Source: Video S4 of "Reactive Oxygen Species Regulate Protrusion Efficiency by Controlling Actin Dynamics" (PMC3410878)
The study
The authors add hydrogen peroxide, a reactive oxygen species, to PtK1 cells (an epithelial line from marsupial kidney) and test what it does to cell migration, to the behaviour of the cell edge and to the actin cytoskeleton.

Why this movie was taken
It is the untreated control for the actin imaging; no hydrogen peroxide was added. Cells were injected with a small amount of X-rhodamine-labelled actin, starved of serum for about 3 h, then kept for about 30 min in control medium with oxyrase to limit photobleaching. In fluorescent speckle microscopy the labelled actin appears as fine bright speckles in the actin filament network, which can be followed over time. Single greyscale panel, spinning-disk confocal, 60X (x1.5) objective. Part of a cell fills the left and centre; the dark area is outside it. One image every 10 s for 10 min (61 frames). No clock or scale bar is seen in the frames supplied.

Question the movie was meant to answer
In an untreated cell, how do the actin speckles behave at the cell edge and further inside, and what does the edge itself do over time?

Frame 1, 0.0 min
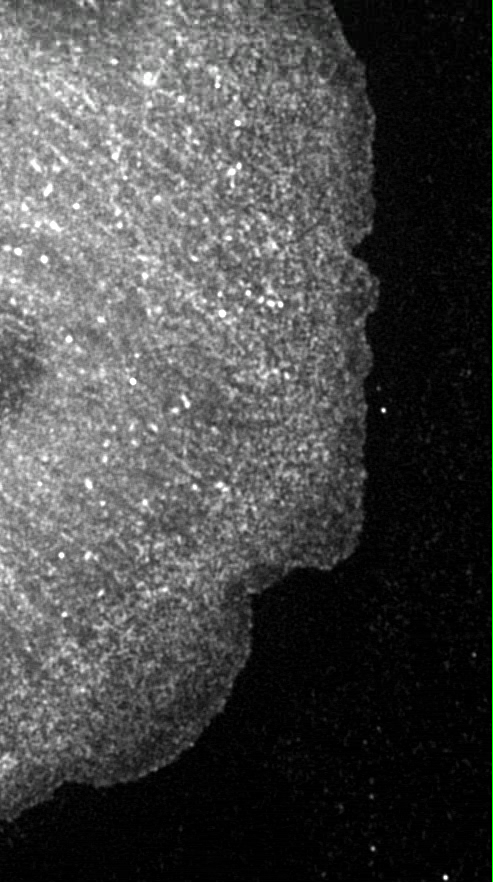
This PtK1 epithelial cell has a broad, thin free margin, where an actin network does the mechanical work of moving the edge. From other work in these cells, Arp2/3-driven assembly at the membrane builds a lamellipodium a few micrometres wide; its network flows rapidly rearward and largely disassembles. Behind it, the lamella moves more slowly, pulled by myosin II and coupled to the substrate through adhesions. The edge advances when assembly outpaces retrograde flow and retracts when it does not. Because only a small fraction of the actin is labelled, filaments incorporate it unevenly: a speckle's appearance reports assembly, its loss disassembly, and its movement network flow. This untreated, serum-starved cell sets the baseline against which peroxide will be judged.

At the start, the cell is well spread. Fine, dense speckles reach right up to the membrane, so filament network supports the whole margin. Farther in, speckles line up in oblique parallel rows, probably contractile bundles of the lamella. The larger bright dots may be actin clusters or aggregated label. Shallow scallops, a small notch and a deep step between two lobes suggest that neighbouring edge sectors protrude and retract independently, but one frame cannot show flow or which sectors are advancing.

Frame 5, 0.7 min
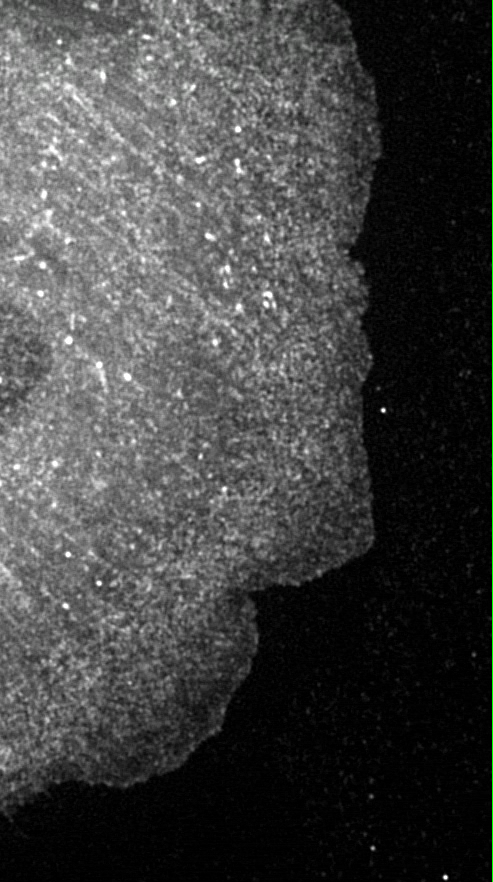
Neighbouring stretches of the margin now prove to be on different programmes, although the network behind all of them flows the same way, inward. Over 40 s the cell pushes out the corner of the upper lobe beside the deep step, turning it from a rounded shoulder into a point, while the lobe's lower flank advances into the step and the top of the lower lobe bulges slightly. The uppermost margin also gains a little ground, yet the small projection just below the notch pulls back and the notch itself stays. Speckled network fills the newly covered area and the speckles just behind the advancing corner still move rearward, so assembly at the membrane must be outpacing retrograde flow there.

The fine speckles near the edge move inward about five times faster than those deep in the cell, as expected for a quickly flowing front grading into a slower, anchored lamella. Farther in, the oblique bundles keep their orientation. Many larger dots vanish or change shape between images and may be vesicles or short-lived actin clusters; others barely move.

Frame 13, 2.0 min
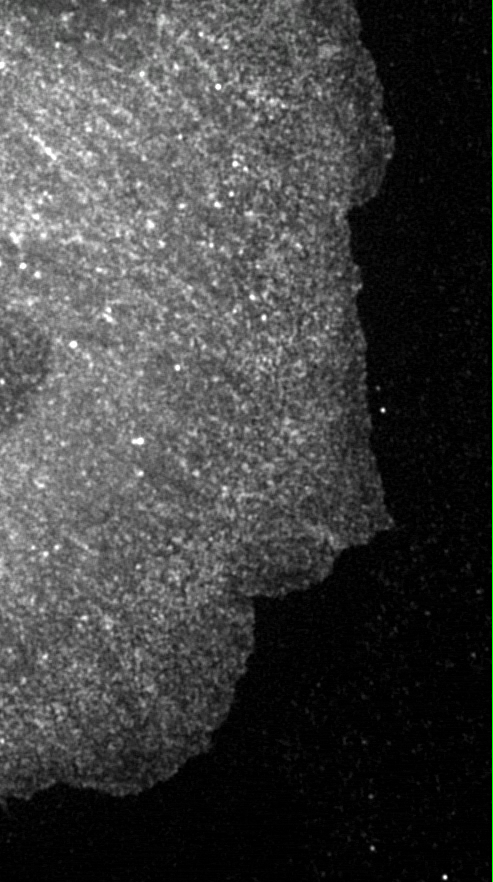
The cell is extending a few edge sectors while the neighbouring ones hold or pull back. The uppermost margin keeps advancing and broadens into a rounded bulge. Its underside now overhangs the stretch below, which has retreated slightly, so the small notch that earlier persisted has opened into a step. The pointed corner of the upper lobe sharpens until about 1.5 min and then stalls. By 1.8 min its underside has pulled in, while the flank closer to the deep step swells into a separate rounded lobe. The lower lobe changes little.

The bulge and the middle margin carry a dimmer speckled fringe, consistent with thin, recently assembled lamellipodial network. Local shifts in Arp2/3 activity or adhesion could explain why protrusion moves along the edge, but neither is labelled here. A thin line of actin running to the kink beside the new lobe may be a bundle resisting advance.

Inside, the oblique bundles keep their orientation, and the bright dots remain a mix of persistent and transient.

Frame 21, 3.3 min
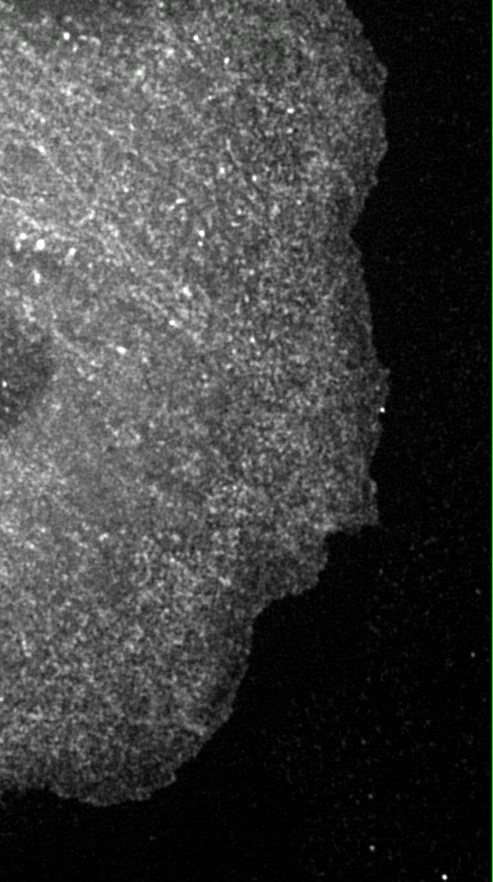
The cell is redistributing protrusion along its margin, with growth moving from the bulge to the stretch below it. That middle margin, flat or slightly retreating at 2.0 min, advances steadily into a convex front with fine speckles close behind. The bulge stops gaining ground: its shoulder holds while its tip and underside pull in, so the step between the two sectors closes to a shallow V. The pointed corner retracts after about 2.2 min, briefly trailing a thin tip that may be a retraction fibre, and the neighbouring small lobe also shrinks. The lower lobe's bottom edge gains a little.

Speckles behind the margin keep flowing inward at much the same overall speed as before, and only somewhat faster behind the retracting corner. The switching therefore seems to depend mainly on how fast each sector assembles actin, with adhesion a possible but unseen influence.

From 2.5 to 3.2 min a short bright actin streak sits at the inner corner of the deep step, perhaps a bundle bearing tension there; it dims by 3.3 min, just as that corner starts to fill with network. Farther in, fine oblique bundles become easier to see, through bundling or a slight focus change.

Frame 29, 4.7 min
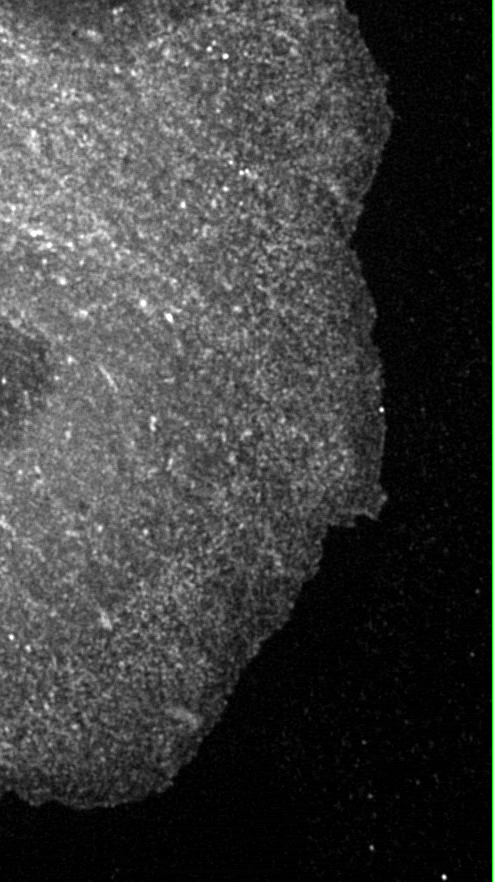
The cell is now protruding into the concavity beneath the upper lobe. The margin below the small lobe pushes outward as the adjoining flank of the lower lobe advances, and by 4.5 min the deep step has become a nearly straight oblique margin. The new area carries dim, finely speckled network. Speckles behind this stretch flow inward faster than they did before it advanced, so the gain comes from a surge of assembly at the membrane and not from a pause in retrograde flow.

Elsewhere, the uppermost bulge regains ground and swells at its upper part, mostly by 4.0 min. The pointed corner persists, and the V below the bulge stays open, with a short actin bundle running toward it, possibly resisting local advance. The lower lobe spreads a little along its bottom edge.

A short bundle just inside the lower lobe creeps steadily away from the edge, carried with the surrounding speckles and slowing as it moves in. It makes the network's rearward flow visible by eye. Farther in, one bright dot barely moves, while other dots and short rods come and go. The oblique bundles are less distinct by 4.7 min, through remodelling or focus drift.

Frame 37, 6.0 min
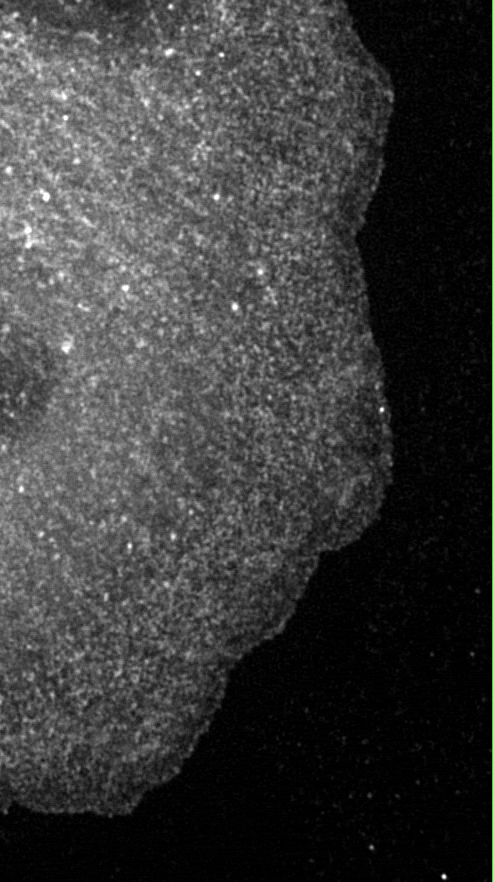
The cell moves protrusion to the lower corner of the upper lobe. The point seen at 4.7 min is absorbed as the adjoining margin pushes outward and its underside fills in from about 5.2 min, making a broad, rounded lobe by 5.8–6.0 min. The speckles behind it go on flowing inward while the edge advances, so assembly is outpacing retrograde flow there. A curved actin feature inside this lobe, clear by 5.7–6.0 min, is already moving inward; it could be an arc left behind the advancing front or a ruffle carried back with the network.

Neighbouring sectors differ. The uppermost bulge fills out along its shoulder and underside, while the middle margin above the growing lobe holds its position. The straight oblique flank becomes scalloped again as a shallow notch opens by 5.8 min, and the bottom edge gains a little ground. The straightened margin was therefore a passing state.

The short bundle near the lower lobe's edge fades after 4.8 min, but the fine speckles around it keep flowing rearward. Farther in, where the flow is slow, oblique rows persist; several dots barely shift from 5.3 to 6.0 min while others come and go.

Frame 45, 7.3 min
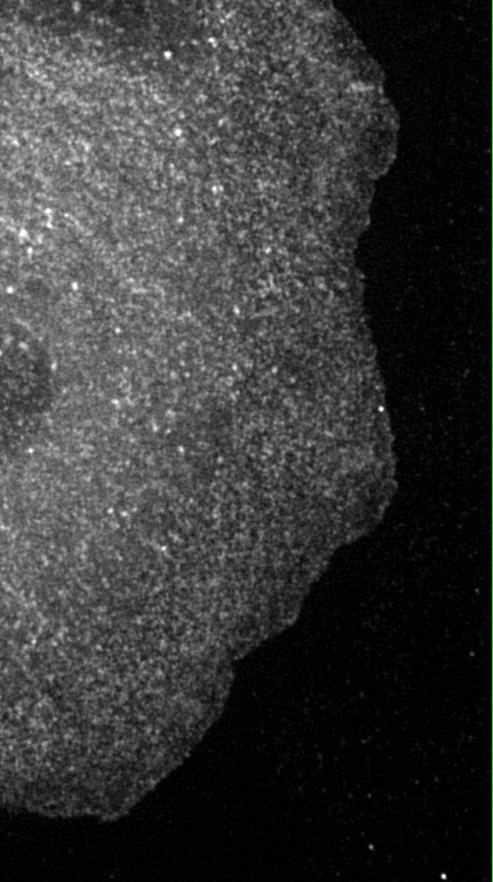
The cell now moves protrusion at its uppermost bulge from the shoulder to the lower side. The shoulder slips back slightly while a small lobe pushes out below it from about 6.5 min, becoming a rounded tip that overhangs the recessed margin by 7.2 min. The lobe's dim interior fits thin, newly assembled lamellipodial network; speckles behind it stream inward as fast as anywhere along the edge, so assembly there must be brisk. A short bright actin streak, present at the shoulder from 6.7 min, probably marks a bundle or small ruffle.

The middle margin slips back a little. The broad lower corner of the upper lobe keeps filling until about 6.7–7.0 min, then stops as its underside pulls in. Its curved actin feature travels steadily inward, at about the speed of the network around it, and fades by about 7.2 min, which fits an actin arc or ruffle being carried rearward. The flank beneath and the side of the lower lobe both advance, leaving a sharper notch between them.

Inside, the oblique rows are clearest around 6.7–6.8 min and weaker by 7.3 min, through remodelling or focus. One bright cluster barely moves until 6.8 min, then is gone by 7.2 min.

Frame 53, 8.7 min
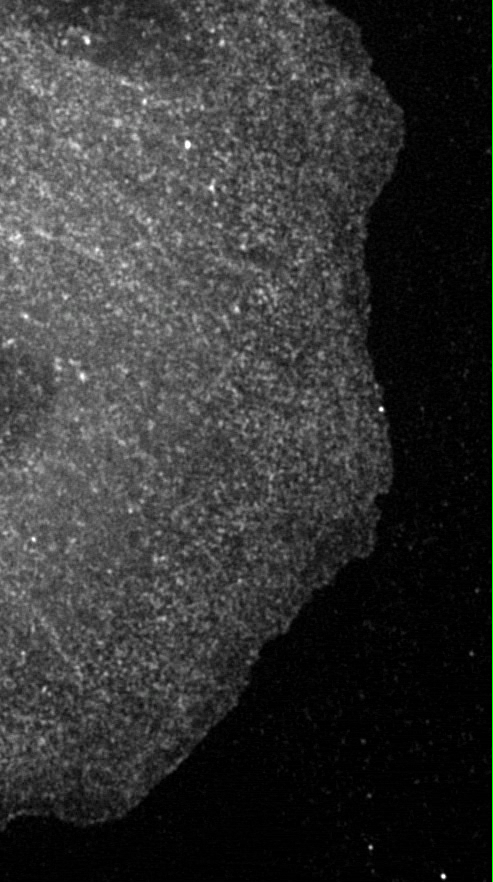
The cell is now evening out much of its margin by filling in recesses. The sharp notch between the flank and the lower lobe is already shallower at 7.8 min, and the lobe's side keeps advancing until the margin is a nearly straight oblique front, much as at 4.7 min. At the uppermost bulge, the tip gains a little until about 7.8 min and then stalls, while the overhang below it softens into a slope.

Just under the upper lobe's lower corner the edge pushes forward from about 7.5–7.8 min, and by 8.0 min carries a dim, speckled fringe. By 8.3–8.5 min a small step marks where the corner above has yielded. Speckles still flow inward behind the advancing stretch, so assembly outpaces flow there. Across the whole margin, though, the rearward flow is now slightly slower than in the first 5 min. The bright dot on the middle margin stays fixed, like those outside the cell, so it is probably label stuck to the glass.

Inside, thin, long bundles stand out by 8.5–8.7 min, including one near the lower lobe running at a different angle, through bundling or focus. An actin-poor zone beyond the uppermost rows has widened; it may be thicker cell body or the nucleus, or a focus change.

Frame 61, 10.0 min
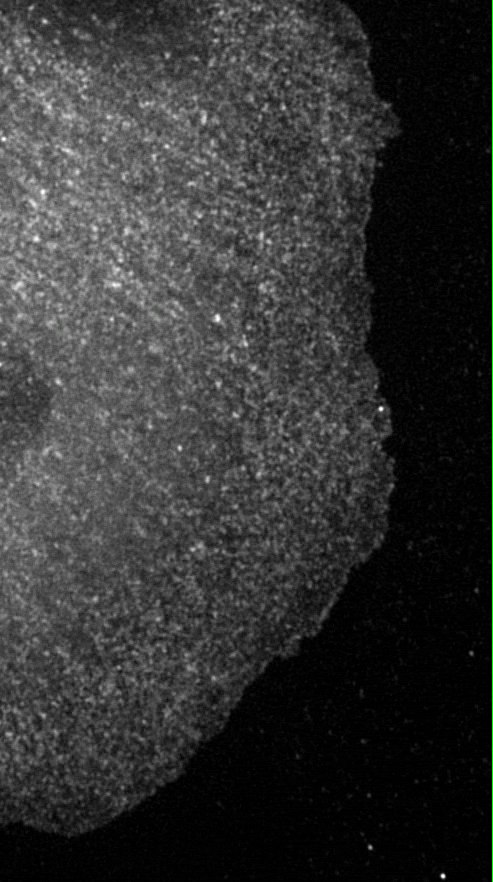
The cell ends the sequence still moving protrusion around its margin. The uppermost bulge, stalled earlier, gives way: its shoulder and underside pull in until only a small, ragged point remains by 9.8–10.0 min, as if one spot were still held by adhesion. Speckles behind it flow inward no faster than usual for this sector, so the retreat points to failing assembly at the membrane rather than a stronger inward pull. Meanwhile the upper lobe's lower corner heals its step by about 9.2 min and rounds out, and the flank below makes the largest advance of the interval, with a small jagged lip from 9.8 min. The bottom edge also gains ground.

Inside, the oblique bundles are sharpest at 9.2–9.5 min, then break up into rows of speckles, through remodelling or focus. The actin-poor zone beyond the uppermost rows keeps darkening relative to its surroundings.

Over 10 min, the untreated baseline is an actin-filled edge whose sectors advance and retreat locally while the network beneath them flows inward almost without interruption, quickly near the margin and about four times more slowly deep inside. That flow persists at the end but is roughly a quarter slower near the edge than at the start.

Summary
This untreated PtK1 cell carries an actin network right to its free edge, drives it steadily inward, and moves that edge sector by sector. In related work, assembly at the membrane drives protrusion against retrograde flow, while myosin II and adhesions organise the slower lamella behind (PMC2535565). From 0 to 2.0 min the cell pushed out an uppermost bulge and sharpened a corner. By 3.3 min the middle margin was advancing as that corner retracted. By 4.7 min the cell had filled the deep step between its lobes; a notch reopened there around 6–7.3 min and closed again by 8.7 min. The uppermost bulge shrank to a ragged point by 10.0 min, while the lower flank and bottom edge gained ground. Newly covered areas held speckled network that kept flowing inward, so assembly outpaced flow wherever the edge advanced. Farther in, oblique actin rows kept their orientation but varied in clarity, bright dots came and went, and an actin-poor zone beyond the uppermost rows darkened, mostly after 6 min.

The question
The movie answers most of it. At the edge, speckles flow inward along almost the whole margin at a nearly uniform speed; across a broad belt behind it the flow falls gradually, to about a quarter deep inside, where directions become mixed. No sharp lamellipodium–lamella boundary is resolved. The edge itself protrudes, stalls and retracts locally, with a net gain of about 4–7% in visible cell area, largest where the deep step was, and no collapse. There is no scale bar, so speeds are relative, and speckle lifetimes were not measured. In the study's single blebbistatin-treated actin movie, inward flow is several times weaker, which fits a myosin II contribution but compares only two cells.

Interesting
1. Edge switching appears to be set mainly by assembly. Behind the fastest advancing sectors the speckles flow inward only slightly more slowly than behind retracting ones, whereas net assembly (edge speed plus flow) is over three times higher. Retracting sectors still assemble actin, just too slowly. Adhesion or filament loss in the outermost rim could contribute. Confidence is moderate. Test: image Arp2/3 or VASP with speckles and paxillin in many cells.

2. Recessed stretches tended to advance over the next 30–90 s and prominent ones to retract, as when the deep step and later notch filled while the pointed corner and bulge regressed. Curvature or membrane tension may steer protrusion, but any edge fluctuating about a mean would show this. Confidence in a cause is low. Test: alter membrane tension and compare with a random-fluctuation model.

3. Rearward flow near the edge slowed by about a quarter after 5 min, clearly at the middle margin and lower corner but not at the uppermost bulge. Maturing adhesions, light damage or the fading label could explain it. Label brightness fell by about a third, whereas the number of bright dots did not fall once that fading was allowed for. Confidence in the slowing is moderate, in the cause low. Test: vary light dose and image paxillin.

4. The middle margin advanced over a bright dot that lay outside the cell at 0.0 min and stayed fixed relative to other dots on the glass. It is probably stuck label over which the network slides. Confidence in the net advance is high, in the dot's identity moderate. Test: seed fiducial beads.

